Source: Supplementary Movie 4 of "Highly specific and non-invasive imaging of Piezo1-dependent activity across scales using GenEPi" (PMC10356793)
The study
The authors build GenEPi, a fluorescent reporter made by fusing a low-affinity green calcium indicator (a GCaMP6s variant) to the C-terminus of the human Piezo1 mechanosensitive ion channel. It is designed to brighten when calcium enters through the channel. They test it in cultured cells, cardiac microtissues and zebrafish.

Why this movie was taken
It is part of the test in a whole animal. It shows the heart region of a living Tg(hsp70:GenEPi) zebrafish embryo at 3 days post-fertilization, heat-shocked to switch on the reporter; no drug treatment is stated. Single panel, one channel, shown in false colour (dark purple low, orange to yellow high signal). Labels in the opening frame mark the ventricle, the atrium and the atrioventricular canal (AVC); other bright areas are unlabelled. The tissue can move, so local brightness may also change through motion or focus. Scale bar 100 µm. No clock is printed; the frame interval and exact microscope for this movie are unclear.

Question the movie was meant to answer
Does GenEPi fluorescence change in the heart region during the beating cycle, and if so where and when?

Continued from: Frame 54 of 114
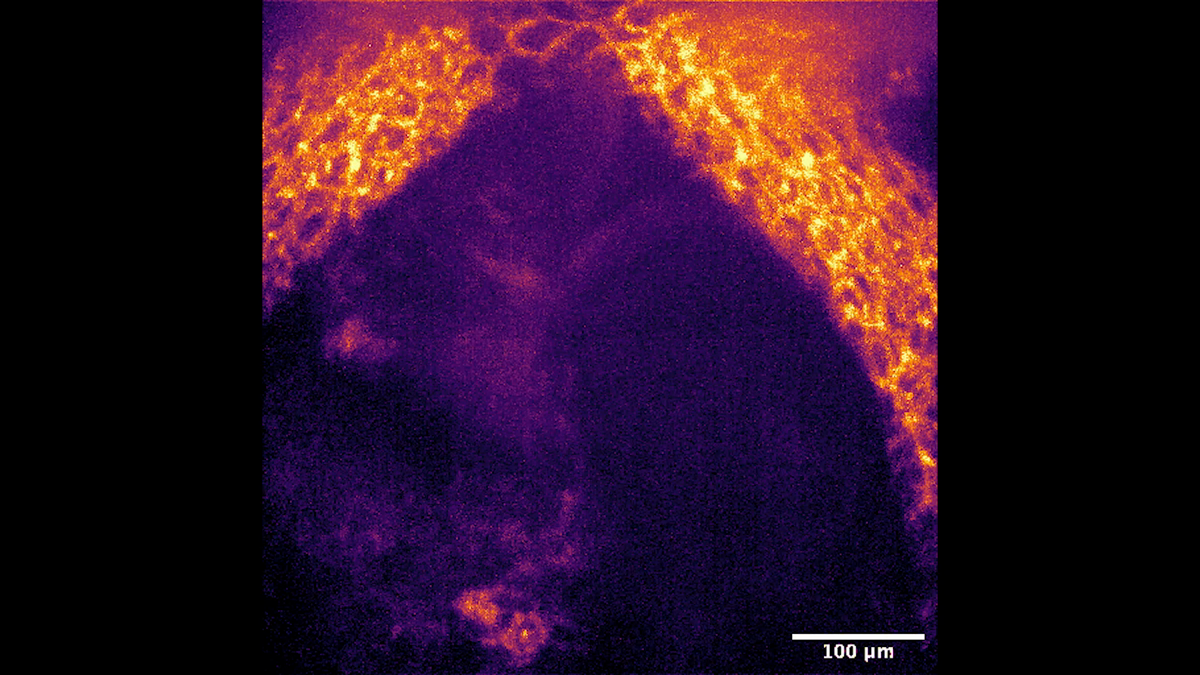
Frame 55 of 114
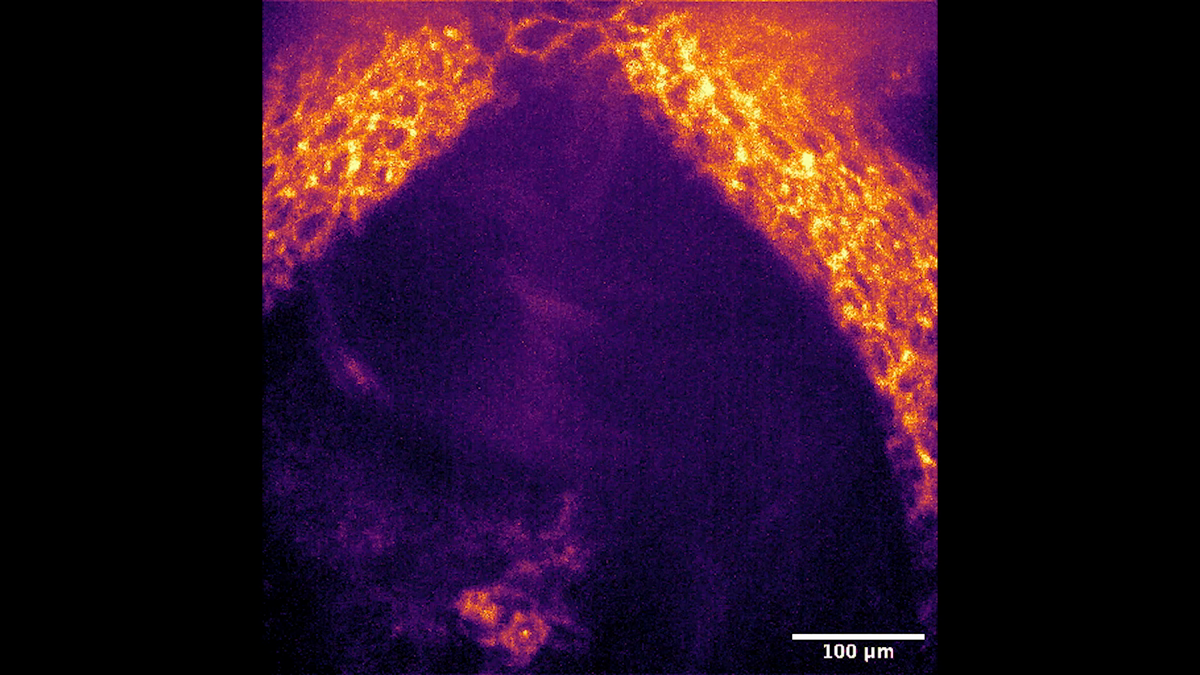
The ventricle opens as filling begins, in the same image as frame 38, so this is the one recorded beat seen again and cannot confirm it. In a single step a dark, rounded lumen appears between the AVC and the outer wall. The edge cluster is no longer recognisable, and a thin sliver lies along a smooth wall. The AVC jumps about 30 µm toward the atrium, the nearby atrial wall line disappears, and very faint lines emerge deeper in the atrium, probably as it begins to contract.

GenEPi signal at the AVC reaches its lowest level of the beat, a little over half of its peak in early ventricular contraction. The fall is not special to the canal: the body of the ventricle loses about a third of its signal in this same step. Piezo1-linked calcium entry may be low before inflow through the canal builds, but a chamber that opens and thins within the imaged plane predicts a loss across both. The flanking cells stay steady, so illumination is not the cause.

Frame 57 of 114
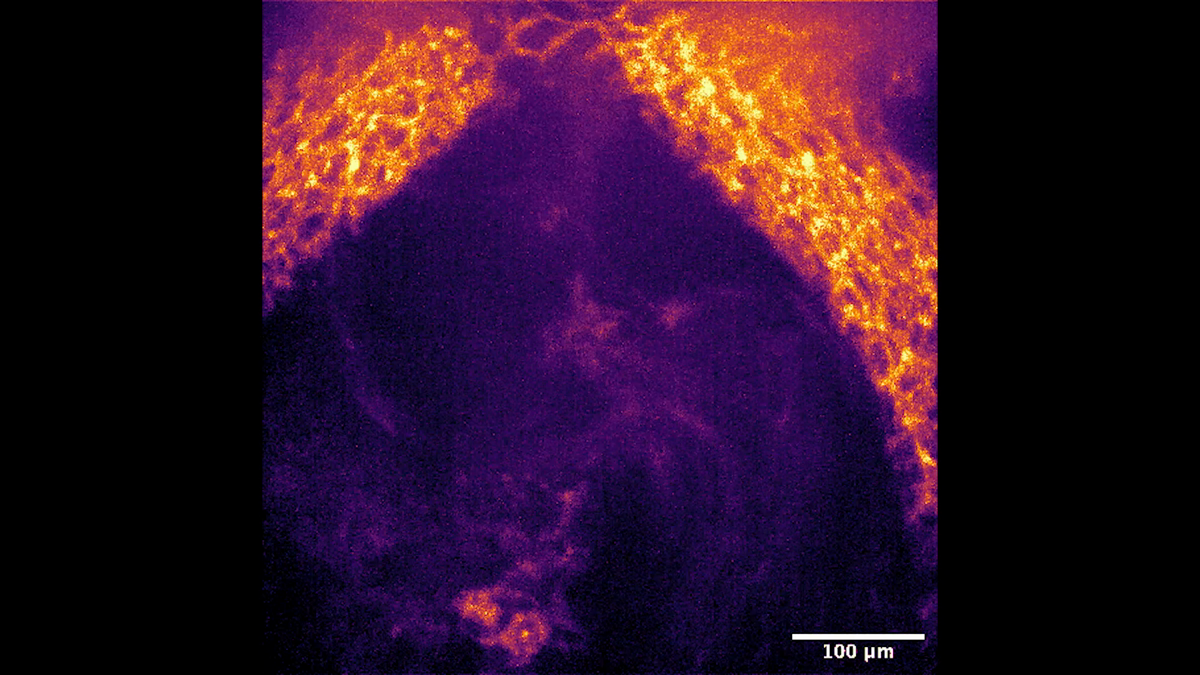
The atrium contracts and tops up a ventricle that stays open, in the same images as frames 38 to 40. Faint curved bands of atrial wall draw together beside the AVC, clearest in the last step. The ventricle's outer wall no longer moves outward: its sliver slides along the border while the wall edges in by about 10 µm, so the chamber is lengthened mainly because the AVC is drawn about 30 µm toward the atrium in one step.

GenEPi signal at the AVC recovers by about a fifth: two patches appear across a darker gap, then the larger spreads into a branched body. Inflow could be opening Piezo1. The patches emerge within one image, perhaps 20–30 ms if this heart beats normally. Standard GCaMP6s responds slowly, but lowered-affinity variants can be far faster (PMC5138832), so speed alone does not exclude calcium. Their appearance during the canal's fastest movement is the better argument for tissue entering focus. The flanking cells beside the ventricle also shift slightly in texture, probably as the beat displaces them.

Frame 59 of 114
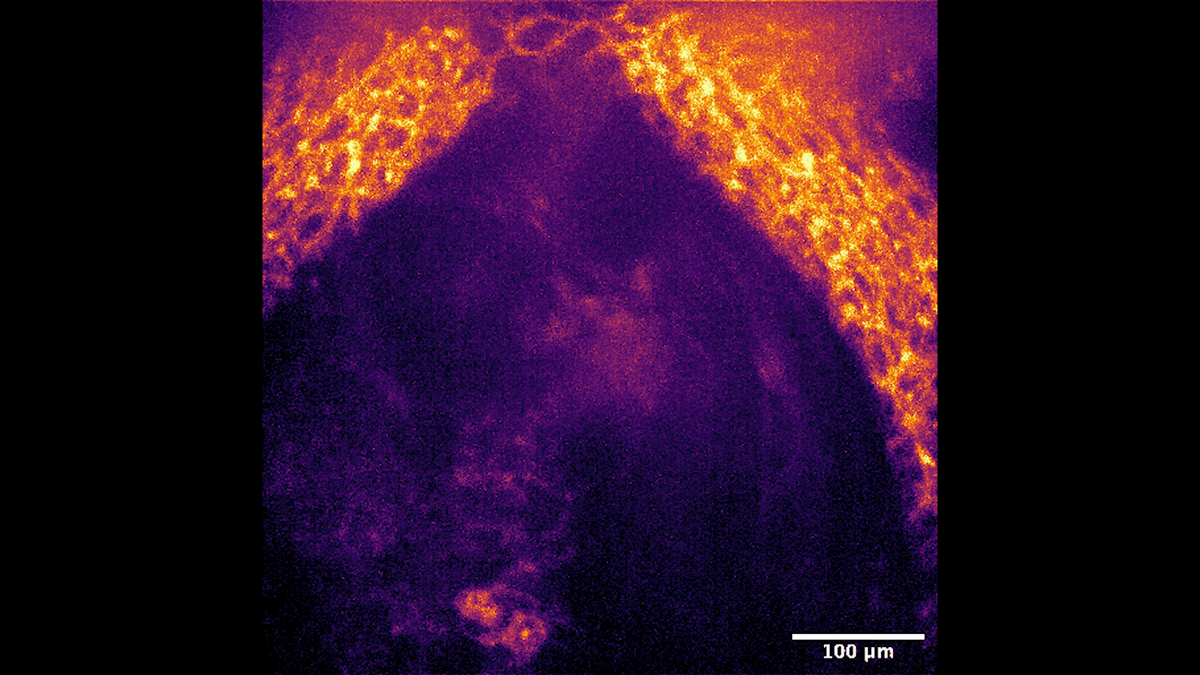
The atrium finishes its contraction, in the same images as frames 40 to 42. Its curved wall bands collapse into a broad, smooth GenEPi patch on the atrial side of the AVC, mostly in the first step, leaving the territory behind them dark. The spindle of outer atrial wall moves inward by about 40 µm, faster in the second step. The smaller AVC patch swings some 35 µm along with the atrial wall and nearer to the larger body, perhaps as the junction shortens and the canal closes. The sliver along the ventricle's outer wall fades and turns back by roughly 20 µm, so filling has probably ended.

GenEPi signal near the AVC rises by about 15%. Piezo1 could be opened by wall strain and inflow here, but the patch grows as the bands disappear into it, which suggests gathered reporter-bearing tissue. The spindle also brightens as it moves inward, away from the canal, showing that wall shortening or focus may raise signal without AVC load. Because the beat is a replay, the agreement with the earlier sequence is not a repeat measurement.

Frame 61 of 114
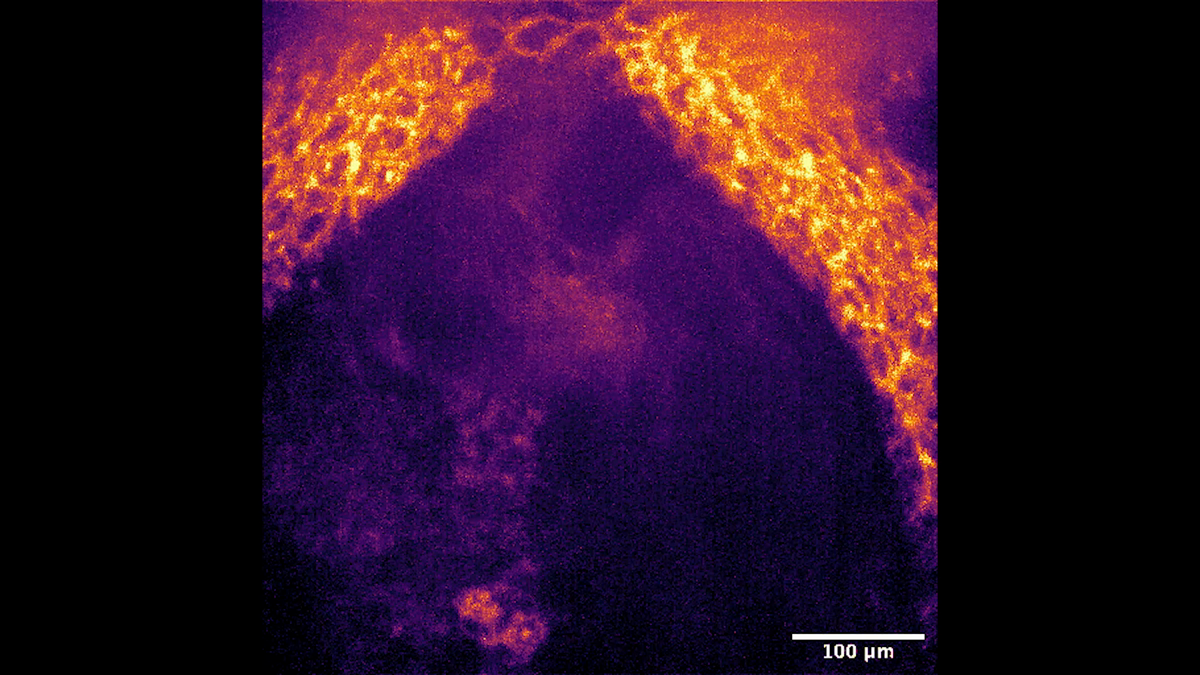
The heart hands over from atrial to ventricular contraction, in the same images as frames 42 to 45. The sliver along the ventricle's outer wall moves inward by about 40 µm, faster in the second step, and becomes more compact and brighter, as expected when stretched wall begins to shorten. The lumen is hazier but still open, so little blood has probably left. The atrial wall spindle edges inward and then disappears.

The AVC moves roughly 20–25 µm toward the ventricle, and its broad GenEPi patch gathers into an oblique body, brightening by about a tenth. Because the signal is still climbing after atrial contraction, it follows the closing and loading of the canal at least as well as it follows inflow. Sustained Piezo1-linked calcium entry under rising ventricular load could explain this, but so could tissue packing together. A speckled tissue outside the chambers also brightens and resolves into a sharper network, so movement into focus raises signal without valve load.

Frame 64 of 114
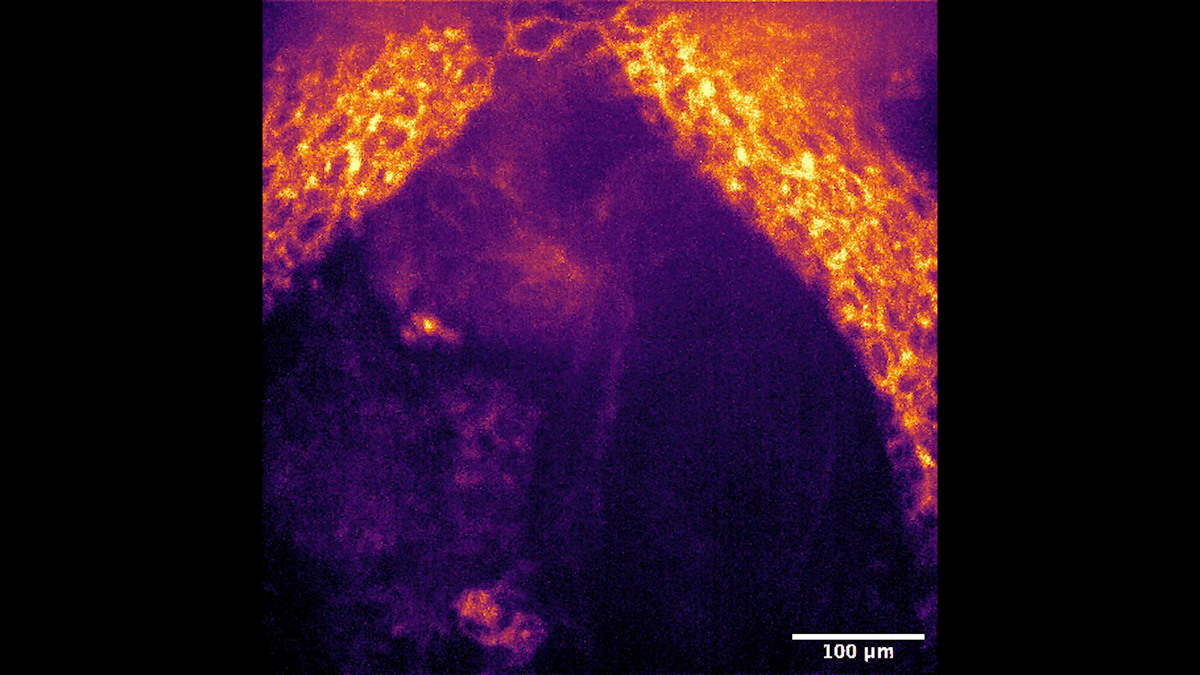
The ventricle contracts, in the same images as frames 45 to 47 followed by the opening scene, where the recorded beat loops again. Its dark lumen fills with haze in the first step, and by the last step thin strands of wall appear. The AVC is pulled roughly 35–45 µm toward the ventricle at a fairly steady pace. Atrial wall lines emerge on both sides of the dark atrial territory, consistent with the atrium being drawn out and refilled as the ventricle shortens.

GenEPi signal at the AVC contracts to a smaller patch and rises by about 15%, peaking at frame 63 before easing slightly. The beat's highest canal signal therefore falls in early ventricular contraction, not in atrial inflow. Systolic load could raise Piezo1-linked calcium entry then, but this is also when the tissue is most compact.

The bright edge cluster appears fully in one step, then moves about 25 µm, with little change in brightness, while the faint wall sliver persists beside it as a separate structure. Such sudden entry beside a steady neighbour favours the cluster moving into focus over a calcium rise.

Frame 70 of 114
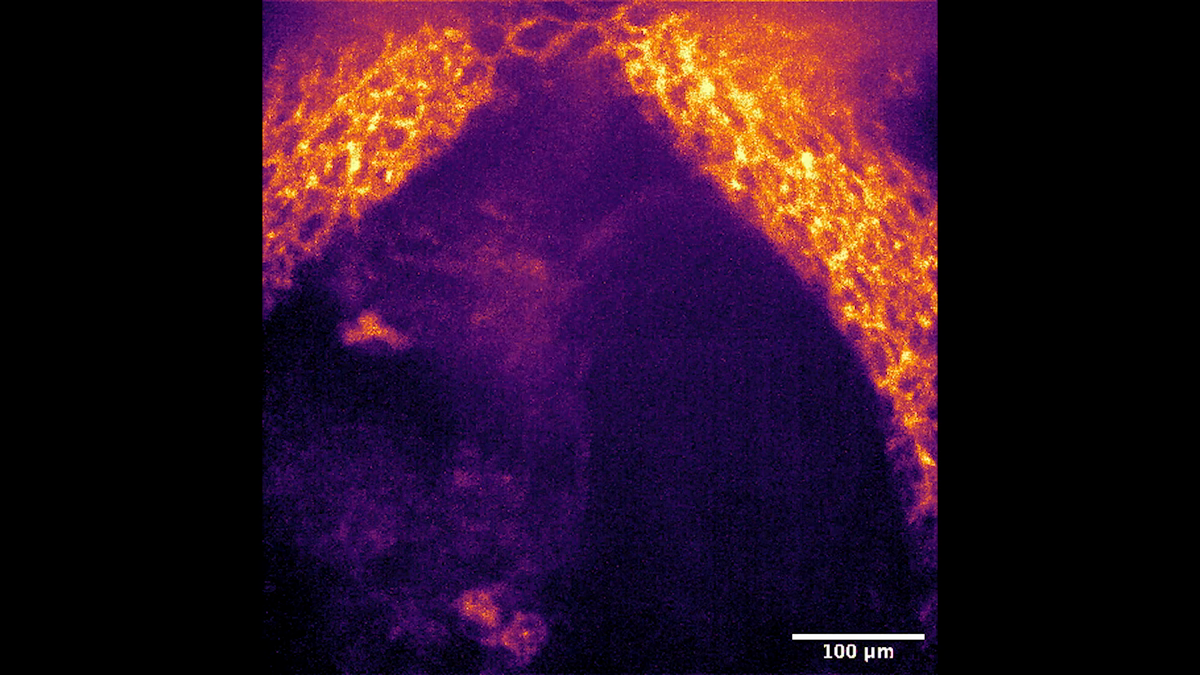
The ventricle completes its contraction in the third showing of the same beat; these are the images of frames 31 to 36, with frame 66 repeating frame 65. No open lumen shows, and strands of GenEPi signal fan from the AVC toward the outer wall, clearest midway. The edge cluster moves about 45 µm away from the canal, slowly at first and mostly in the last two steps, so contraction may be giving way to relaxation. The AVC shifts only about 20 µm the same way, and the atrial wall beside it follows, consistent with the atrium still being stretched and refilled, although its far wall fades from view.

GenEPi signal at the AVC dims by about a fifth over several images and spreads. This gradual decline is compatible with falling Piezo1-linked calcium entry, but signal elsewhere in the heart region falls over the same steps, by about a tenth, and fanning tissue would dilute reporter at a similar pace. The edge cluster stays bright until its core dims in the last step, and the speckled tissue outside the chambers also fades, so focus still contributes. The flanking cells stay largely steady.

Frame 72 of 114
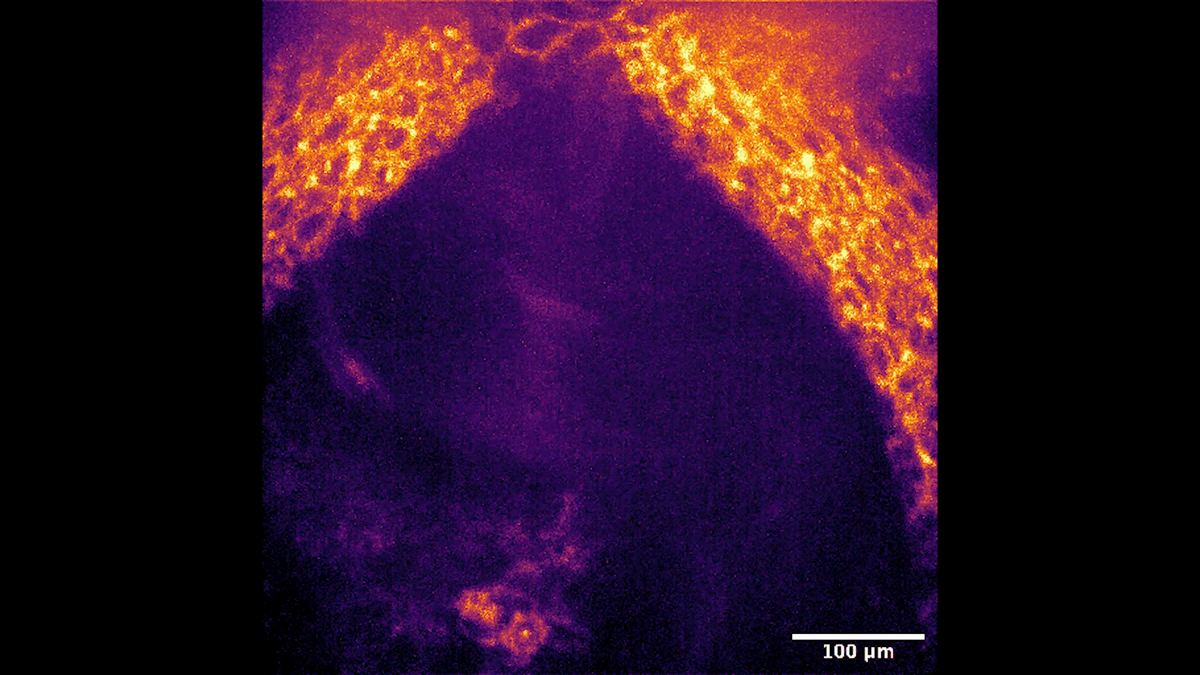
The ventricle passes from late contraction through relaxation into filling, in the same images as frames 36 to 38, so the exact match in timing is a property of the loop and says nothing about how regular this heart is. Most of its strands of GenEPi signal go in the first step, and by the second a dark, rounded lumen opens inside a smooth outer wall. The AVC then swings about 30 µm toward the atrium, the adjacent atrial wall line disappears and very faint lines appear deeper in the atrium, probably as it begins contracting.

The AVC's fan of GenEPi signal narrows to an oblique streak and loses about a quarter of its brightness. Piezo1-linked calcium entry may be low here. The strands vanish within one image, perhaps 20–30 ms at a normal heart rate. A lowered-affinity sensor might decay that fast, but the chamber wall is moving and thinning in the same step, so strands leaving focus remain the simpler reading. The edge cluster dims before the separate thin sliver shows along the wall. The flanking cells stay largely steady.

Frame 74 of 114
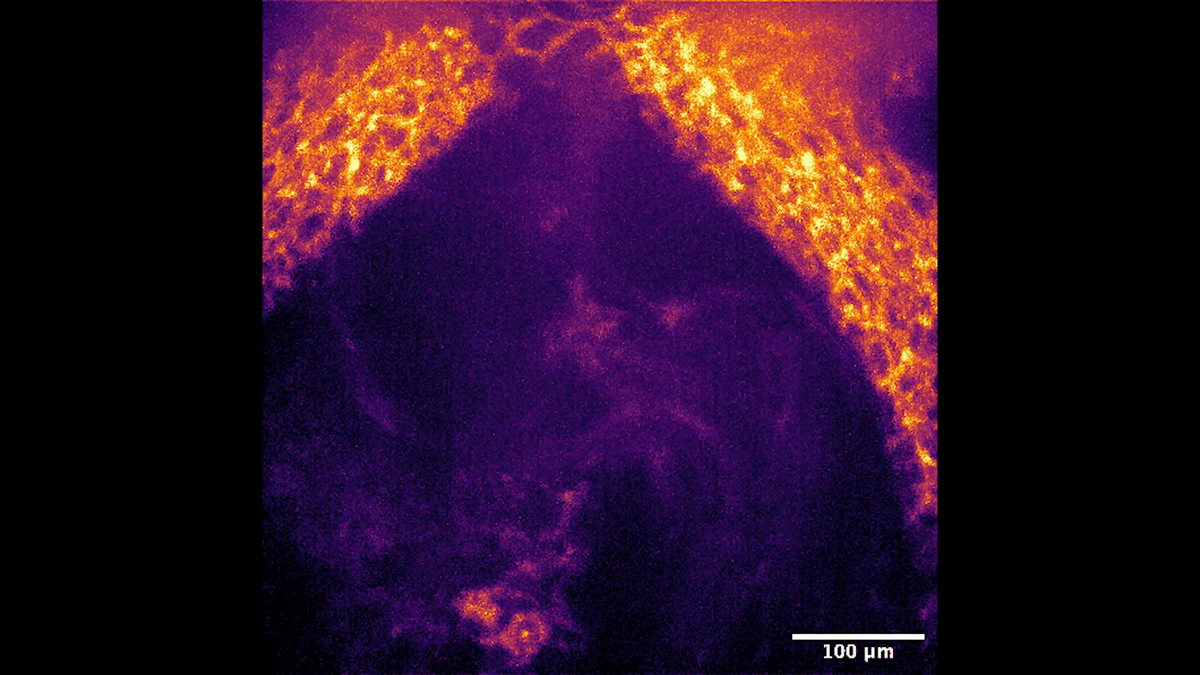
The atrium contracts and tops up an open ventricle, in the same images as frames 38 to 40. Faint, curved bands of atrial wall emerge and draw into a clearer arch beside the AVC. The sliver along the ventricle's outer wall slides about 35 µm along the border and dims while the wall itself edges inward, so the chamber is no longer being pushed out at this side. The AVC moves roughly 30 µm toward the atrium in the first step, then almost stops.

GenEPi signal at the AVC recovers as two patches across a darker gap. Both appear in that first step; the larger then spreads into a branched body, and the smaller becomes more compact where a faint line of atrial wall meets the canal. Inflow could be opening Piezo1, and overall brightness does climb a little further in the second step, when the canal is almost still. Yet the patches first appear during the fastest movement, which favours tissue entering focus for that part. The flanking cells beside the ventricle shift slightly in texture, so the beat probably displaces them too.

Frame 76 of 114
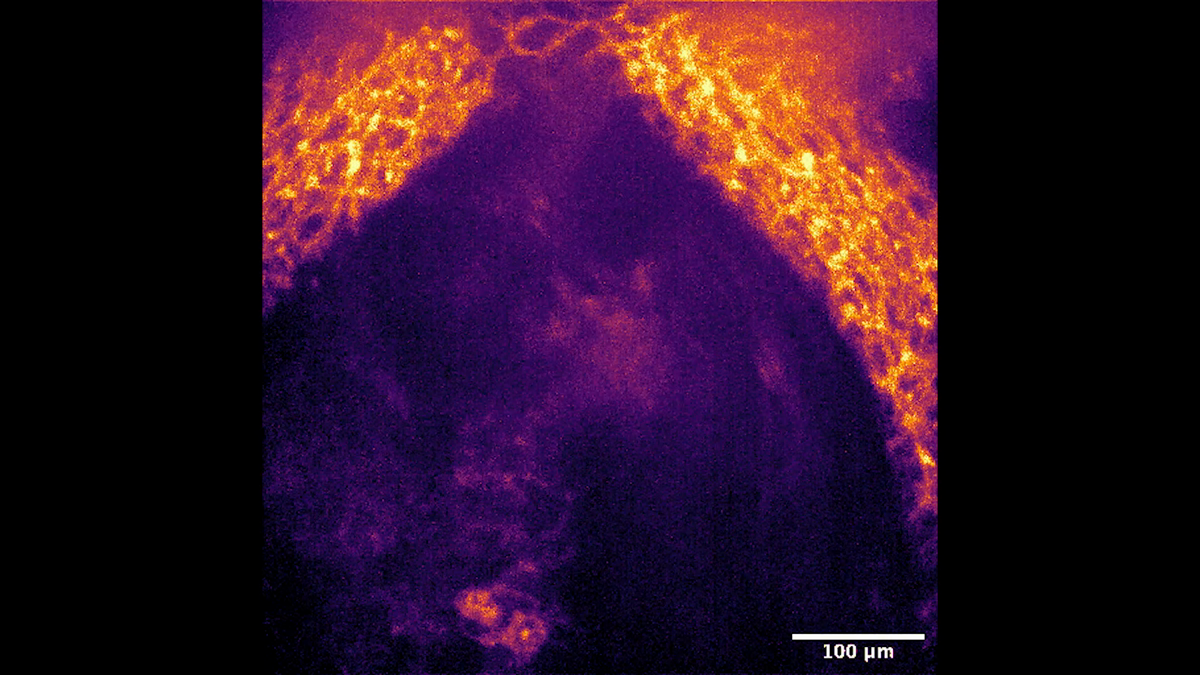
The atrium finishes its contraction, in the same images as frames 40 to 42. Its arched wall bands collapse mainly in the first step into a smooth GenEPi patch on the atrial side of the AVC, leaving dark territory behind. The smaller AVC patch swings about 35 µm with the atrial wall and nearer to the larger body, consistent with a shortening junction and perhaps a narrowing canal. The sliver along the ventricle's outer wall fades and turns back by roughly 20 µm, so filling has probably ended.

GenEPi signal near the AVC spreads over a larger area and brightens by about 15% in its strongest tissue. Inflow and wall strain could be opening Piezo1 in more cells, but gathering of wall into the patch predicts the same pattern. The outer atrial wall spindle moves inward and brightens chiefly in the second step, after the arch collapses, so its signal follows its own movement. A replay of one beat strengthens neither the timing nor the calcium interpretation; that would need further recorded beats and a calcium-insensitive reference.

